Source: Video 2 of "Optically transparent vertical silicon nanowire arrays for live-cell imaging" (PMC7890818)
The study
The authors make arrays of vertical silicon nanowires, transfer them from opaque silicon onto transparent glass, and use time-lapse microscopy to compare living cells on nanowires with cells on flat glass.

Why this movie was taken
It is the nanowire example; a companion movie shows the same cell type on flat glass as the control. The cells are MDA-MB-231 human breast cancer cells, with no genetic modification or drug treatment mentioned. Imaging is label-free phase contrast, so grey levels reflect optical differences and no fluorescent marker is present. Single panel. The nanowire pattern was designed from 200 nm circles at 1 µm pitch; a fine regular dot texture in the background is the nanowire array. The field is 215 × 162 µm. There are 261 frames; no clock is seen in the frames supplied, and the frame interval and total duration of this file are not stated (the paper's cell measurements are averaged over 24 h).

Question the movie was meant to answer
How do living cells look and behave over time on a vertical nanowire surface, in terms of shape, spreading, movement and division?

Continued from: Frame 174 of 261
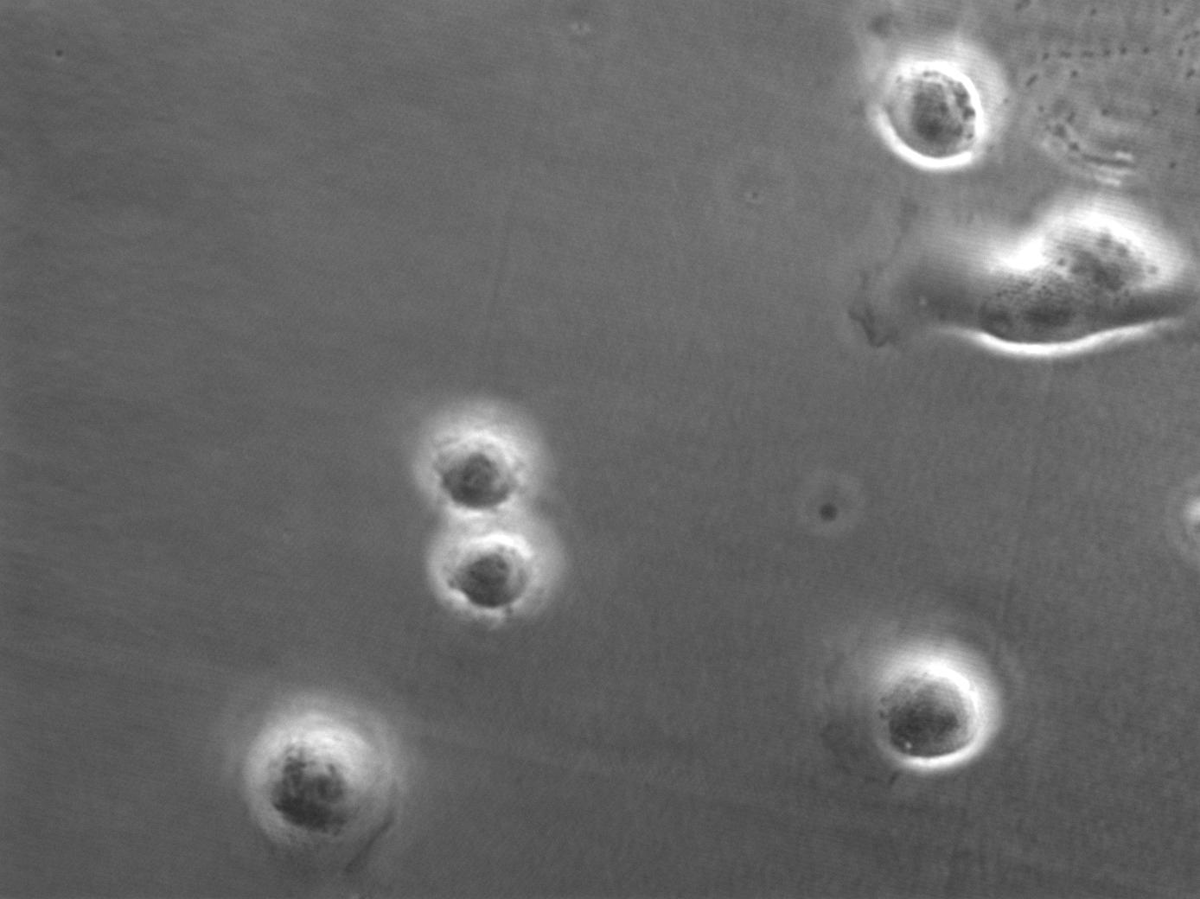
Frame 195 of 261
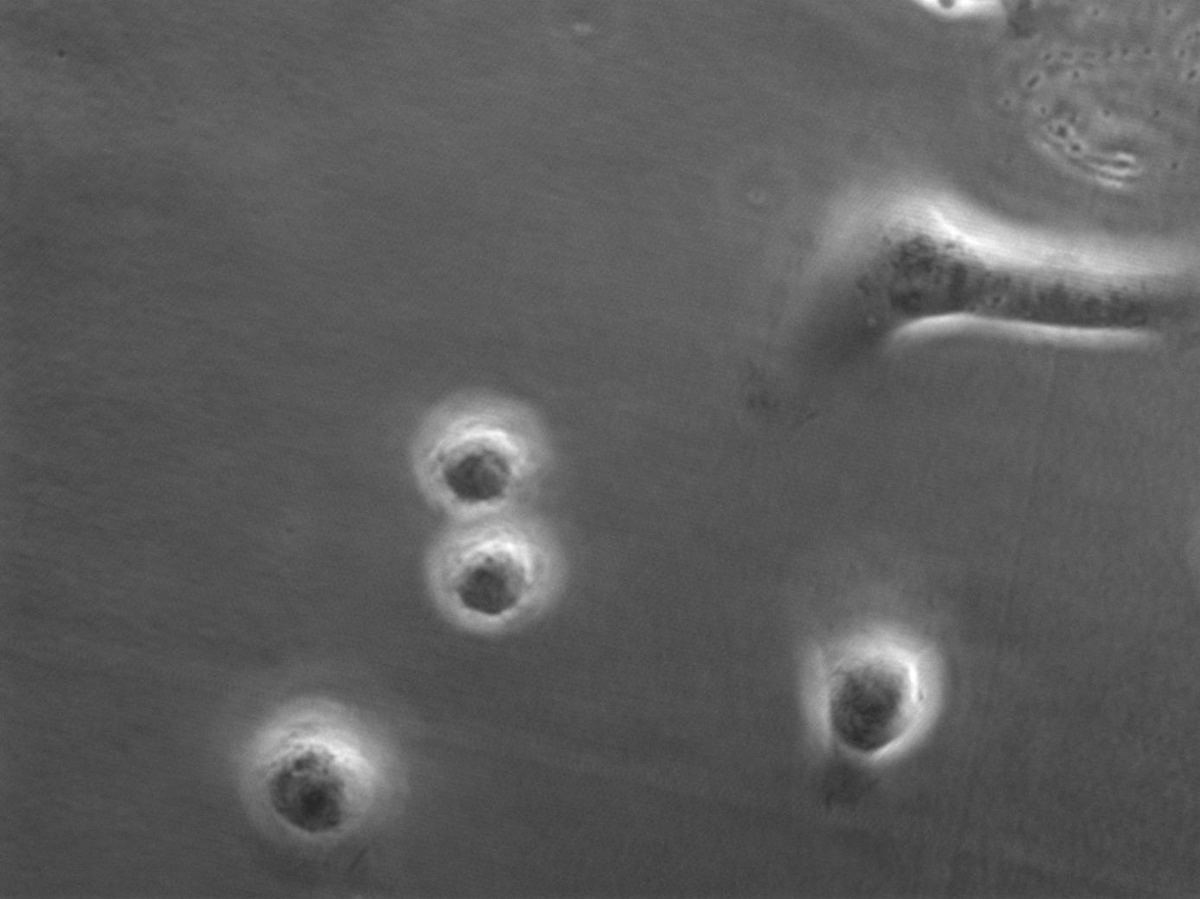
The contact pair has become an aligned migrating unit, with the leading cell pulling hardest on the nanowires. Its folded front restarts and advances roughly 20 µm as shifting dark ruffles, curving toward the lower-right cell. Its body follows by a similar distance, so the stall at frame 174 was brief. The partner sinks from its overlapping hump into line behind, and the two stretch into one strap extending past the field edge. Traction from the front probably draws both out, but their boundary is lost, so tandem crawling and tight overlap cannot be told apart; fusion is not shown.

The central cell moves steadily away from that lamella, about 25 µm, until nearly out of the field. This strengthens contact repulsion, though one encounter is not proof.

The lower-right cell creeps about 11 µm toward its rebuilt front and gains a small dark foot, so that front held better than I suggested. The central sisters and lower-left cell stay round, and no cell divides.

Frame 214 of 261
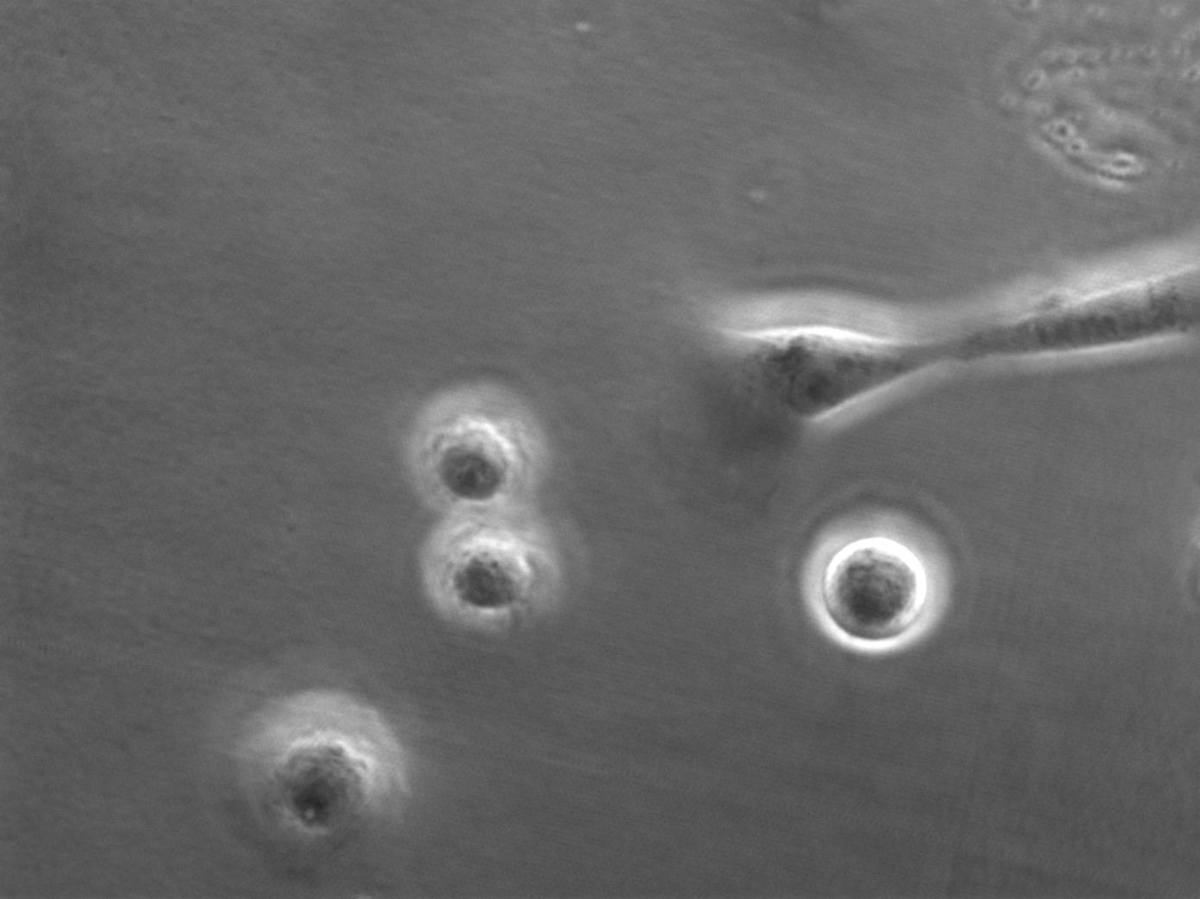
The leading cell keeps crawling over the nanowires and draws the strap behind it thin. Its body advances about 25 µm toward the central sisters behind a broad lamella, whose ruffled tip moves forward until about frame 208, then fades. A narrow waist now separates its body from the thicker part behind. This may mark the lost boundary with its partner, favouring two cells being drawn apart over fusion, though a single cell with a stretched tail is not excluded.

The lower-right cell's dark foot proves to be its rear: it lengthens and narrows into a tail as the body creeps toward its faint front. Between frames 211 and 214 the tail vanishes and the body jumps about 13 µm, becoming a smooth, bright-rimmed sphere with no lamella. Rear adhesions probably yielded to actomyosin tension, as in earlier cycles, but such complete rounding could also be mitotic entry; no furrow is seen.

The central cell has left the field. The central sisters and lower-left cell remain round, so adhesion still differs widely between cells.

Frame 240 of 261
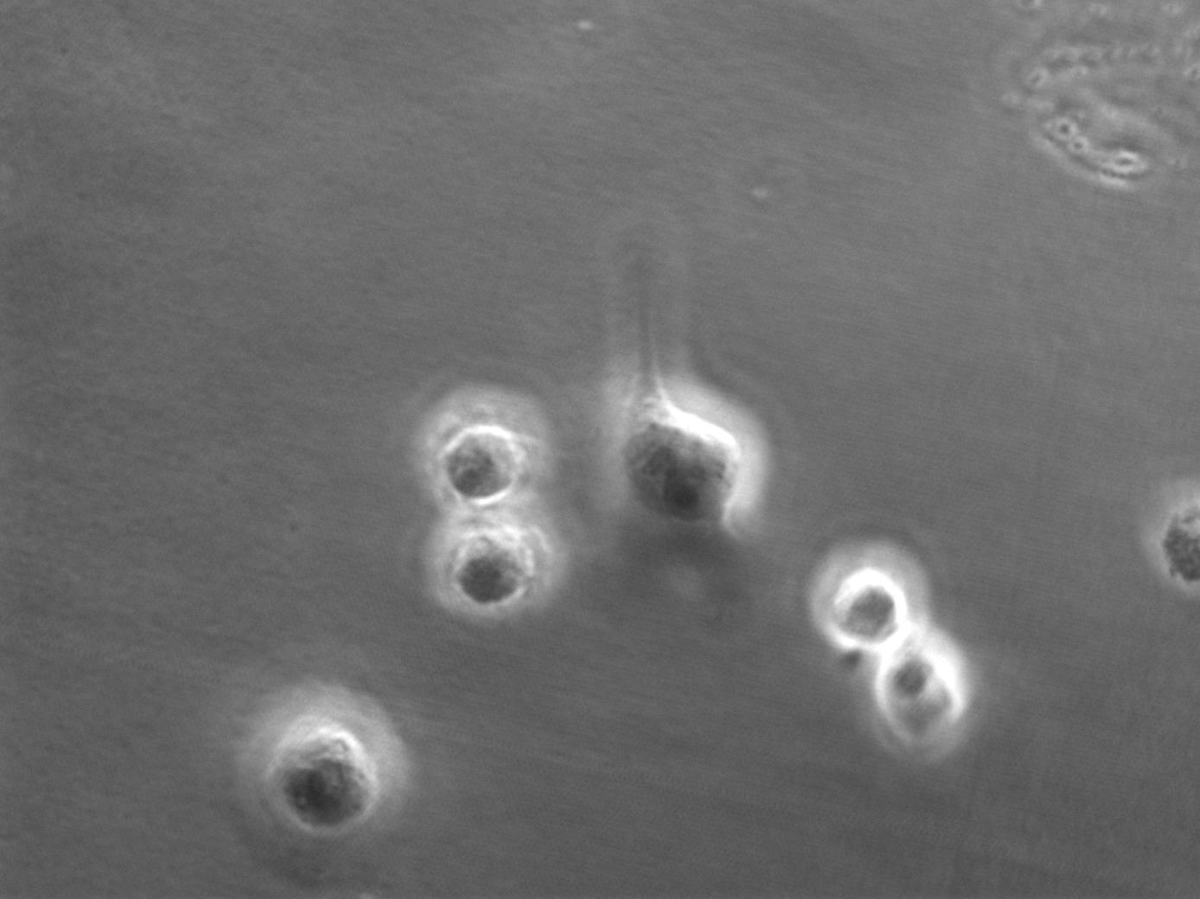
The nanowires allow a third division. The lower-right cell stays a smooth sphere, 18–20 µm across, through frame 229, then elongates to about 24 µm with an indented side. One frame later it is two lobes joined at a waist, the clearest sign of a cleavage furrow. Vigorous blebbing follows: by frame 236 the lobes bulge into a cluster with dark knobs, and by frame 240 two similar bodies of about 14 µm remain. The rounding at frame 214 was therefore probably mitotic. Cortical pressure probably escapes through blebs as the cytokinetic ring closes; two lobes before the blebbing and two bodies after it argue against apoptotic break-up, though daughter survival and chromosome partition cannot be judged.

The leading cell pulls away from its partner: their waist thins to a long thread while the thick rear part recedes out of the field, which strongly favours two cells over one. Its body advances nearly 30 µm toward the gap between the central sisters and the dividing cell. The thread, still taut at frame 238, is gone one frame later, as if it broke or recoiled under tension. By frame 240 the body is compact, trailing another thin process on a different side, probably a new rear tether.

The central sisters and lower-left cell stay round.

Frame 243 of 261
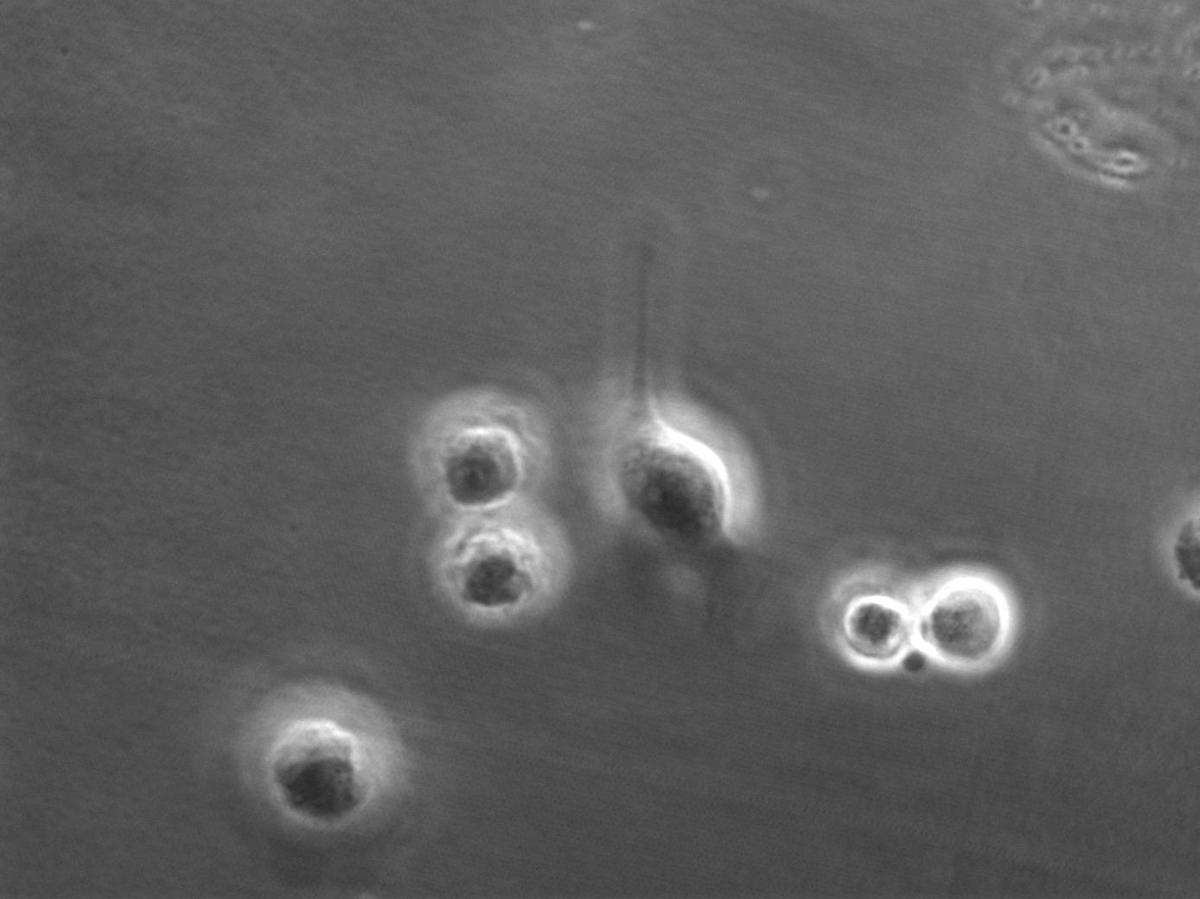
The newly divided cell has settled from its blebbing phase into two smooth, rounded daughters that remain in close contact, which strengthens the case for cytokinesis over apoptotic break-up. One daughter swings about 12 µm around its sister within the first frame step and the pair then turns only slowly, so neither is likely to be firmly gripping the nanowires yet. The daughters now look unequal, about 12 and 16 µm, so I was too quick to call them similar at frame 240. Pressure-driven flow between them during blebbing could cause this, but different heights in focus could exaggerate it. A small dark body stays in the cleft between them, probably a residual bleb or fragment; whether a bridge persists cannot be seen.

The leading cell advances about 3 µm toward its shadowed front and becomes more oval. The far end of its thin process holds its place while the process lengthens, which supports a rear tether under tension.

The central sisters and lower-left cell remain round.

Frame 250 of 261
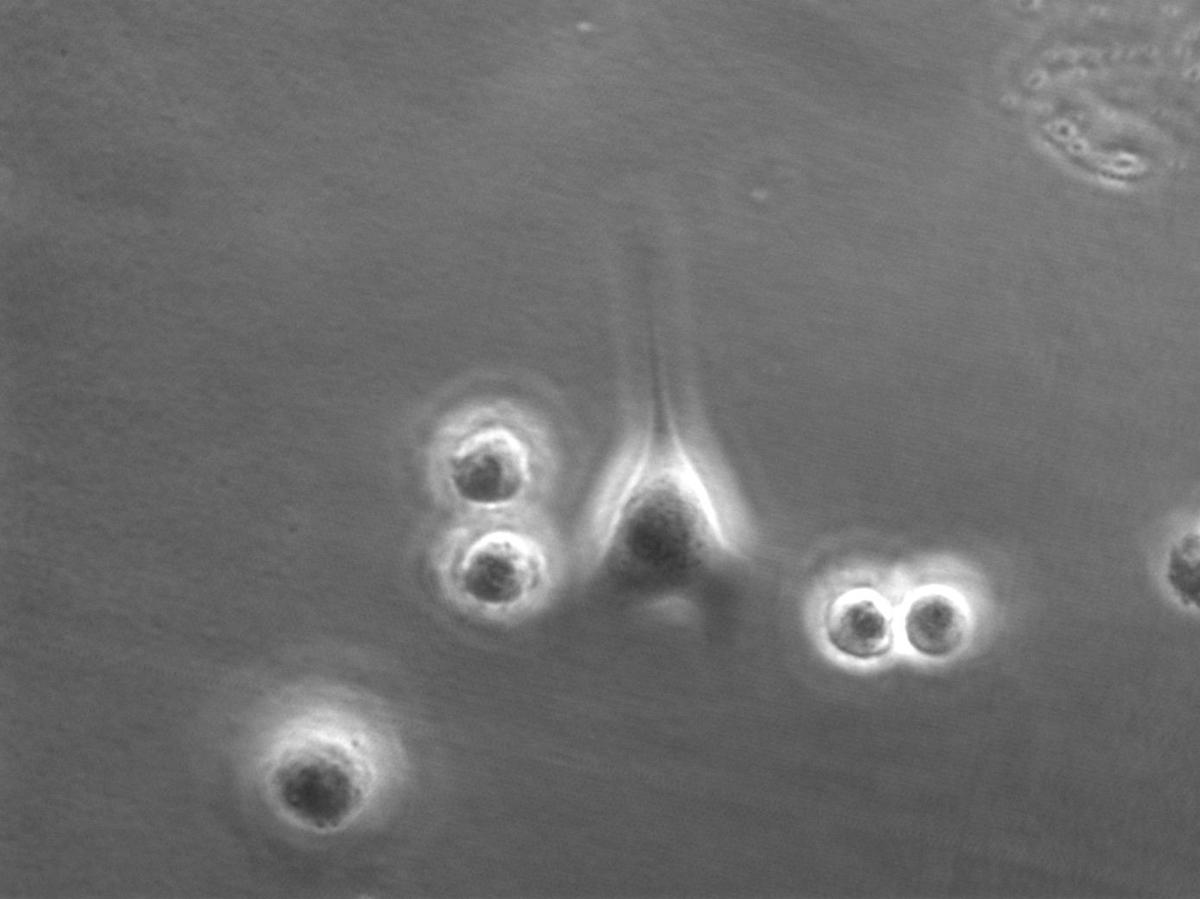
The leading cell has re-established a clear front-to-rear axis on the nanowires, and its rear tether now bears on the whole body. Its oval body becomes a tapered cone between frames 245 and 247, then widens at the front into two corners with a shadowed lamella between them. The body advances about 9 µm while the far end of the tail holds its place, so the tail lengthens. This fits traction from a broad front pulling against a persistent rear adhesion.

The newest daughters finish calming down. Small blebs appear at either side of their cleft, change sides and are gone or barely visible by frame 250, which favours blebs over the residual fragment I suggested. The daughters are now nearly equal, about 13 µm each, so their inequality at frame 243 was temporary. The larger one shrinks more than its sister grows, so fluid exchange alone is insufficient; bleb retraction, height or focus probably contributes. Both remain round and touching, without spreading.

The central sisters and lower-left cell remain round.

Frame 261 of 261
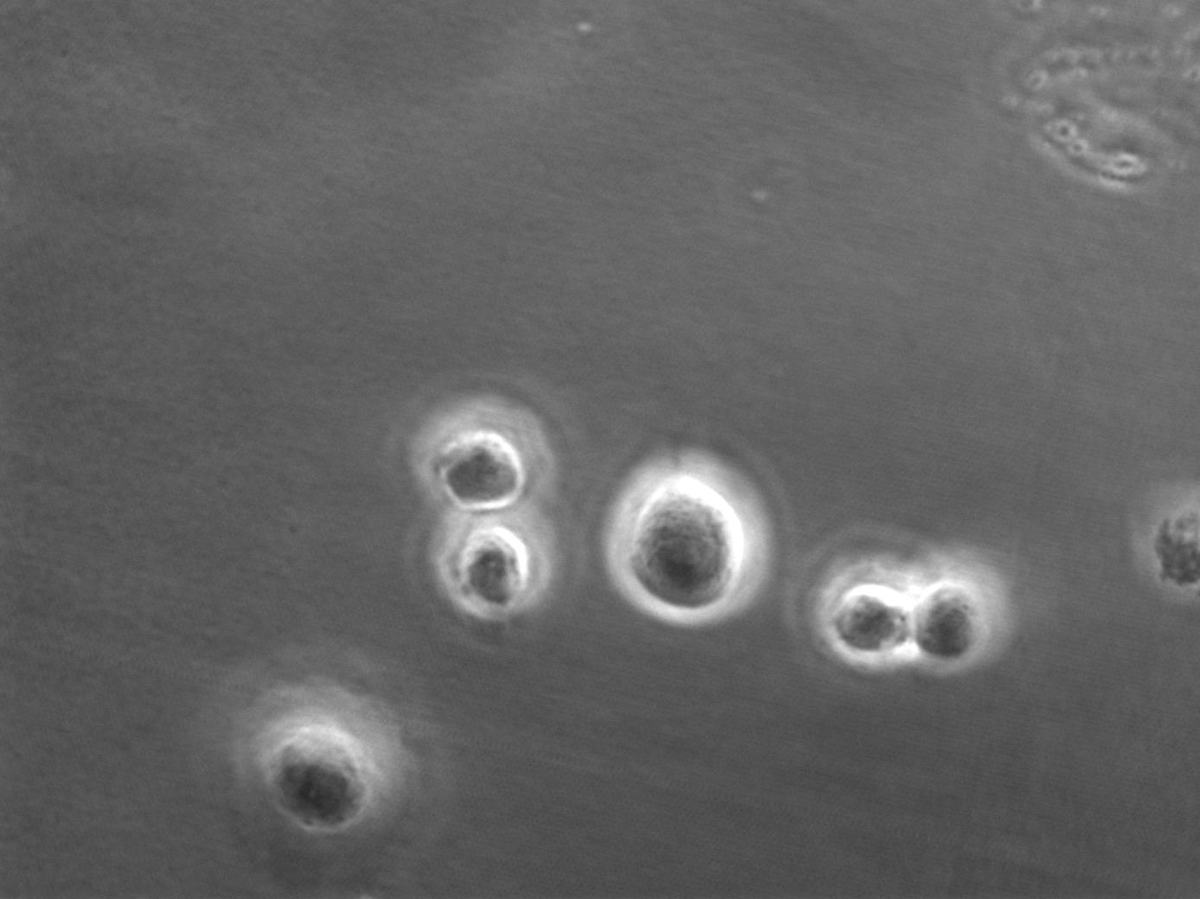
The leading cell loses its grip and collapses, this time from the front first. Its shadowed lamella fades and the two front corners draw in by about frame 257, while the tail is still stretched. The tail then shortens by frame 259 and is gone by frame 261, leaving a smooth, bright-rimmed oval about 18 by 24 µm. The body ends only about 5 µm away, so this recoil gains little ground, unlike cycles in which the lamella held as the rear released. Front adhesions probably failed under actomyosin tension, but mitotic rounding is also possible, since the lower-right cell rounded similarly before dividing.

The newest daughters turn from round to slightly oval and angular, and the outer one's halo dims, perhaps early re-spreading. The central sisters and lower-left cell remain compact.

Across this movie, cells on nanowires can protrude, crawl and divide, but broad spreading seldom lasts. Whether the nanowires cause that requires the flat-glass control.

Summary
MDA-MB-231 cells probably move here by coupling actin-driven protrusion at the front to actomyosin contraction at the rear, through adhesions that must hold long enough to bear traction. On nanowires these adhesions often seem to fail. At frame 1 most cells are compact, and by frames 4–17 two loosely held cells drift away. The central cell throws out veils that collapse with little travel (frames 27–79), then makes a real crawling step by frame 133 on feet that it keeps losing and renewing. The lower-right cell crawls in cycles: its lamella advances, its body stretches to as much as 50–70 µm and its rear recoils abruptly, within one frame step at frames 103–104 and 163–164. Three divisions occur: one by frame 54, one soon after, and one at frames 229–240, following complete rounding. Around frame 157 a newcomer meets a migrating daughter; the two stretch into a strap at frame 195 and have separated by frame 240. The leading cell then polarises, but collapses by frame 261. The lower-left cell stays compact throughout.

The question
The movie answers this partly. Cells on nanowires are mostly rounded or compact, with brief polarised spreading (frames 27, 103 and 195). They move unevenly: some crawl repeatedly (frames 41–133), while the lower-left cell barely moves (frames 1–261). They can divide, with two daughters visible around frames 54, 75 and 240. One daughter pair separates and migrates by frame 104, so division can yield motile cells. In the companion flat-glass movie one cell opens a lamella about 40 µm across by frame 15 and two cells repeatedly elongate and crawl, while a third stays round for most of it. No such wide radial lamella appears here, which fits reduced spreading on nanowires, but so few cells cannot prove it. Mouse fibroblasts on 4 µm-long gallium phosphide wires at one per µm² divided but did not migrate (PMC4686997); cells here do crawl at a 1 µm pitch, so cell type or wire geometry probably matters. The unknown frame interval and softer focus after about frame 110, which could hide thin lamellae, prevent reliable rates.

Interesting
1. Sister pairs diverge after division. The upper-right daughters separate by frame 104, while the central sisters remain compact and together to frame 261. They may differ in adhesion recovery, abscission or health. The contrast is clear, its cause unknown. Paxillin, midbody and viability reporters, followed over many divisions, would test this.

2. A cell leaves durable material on the array. The upper-right cell's remnant, a beaded rod, separates by frame 27 and persists to frame 261. Its daughter climbs over it, grips it until about frame 153 and lets go, leaving its beads in place. Adhesion to the nanowires may exceed membrane strength locally, or the beads may be migrasome-like, since migrasomes form by swelling of retraction fibres (PMC9950420). I am confident of the residue, not its identity; other dots nearby may be marks on the substrate. Membrane and integrin labels, tetraspanin-4 and electron microscopy could identify it.

3. Contact has mixed outcomes. The central cell moves away from a lamella (frames 174–195), whereas the newcomer and daughter travel together. Front-to-front contact may repel while front-to-rear contact permits following. Two cells also line up into a strap and later part in the flat-glass movie, so nanowires are not needed for that. This is tentative, from single encounters; many tracked collisions, with Rac and RhoA reporters, would test it.

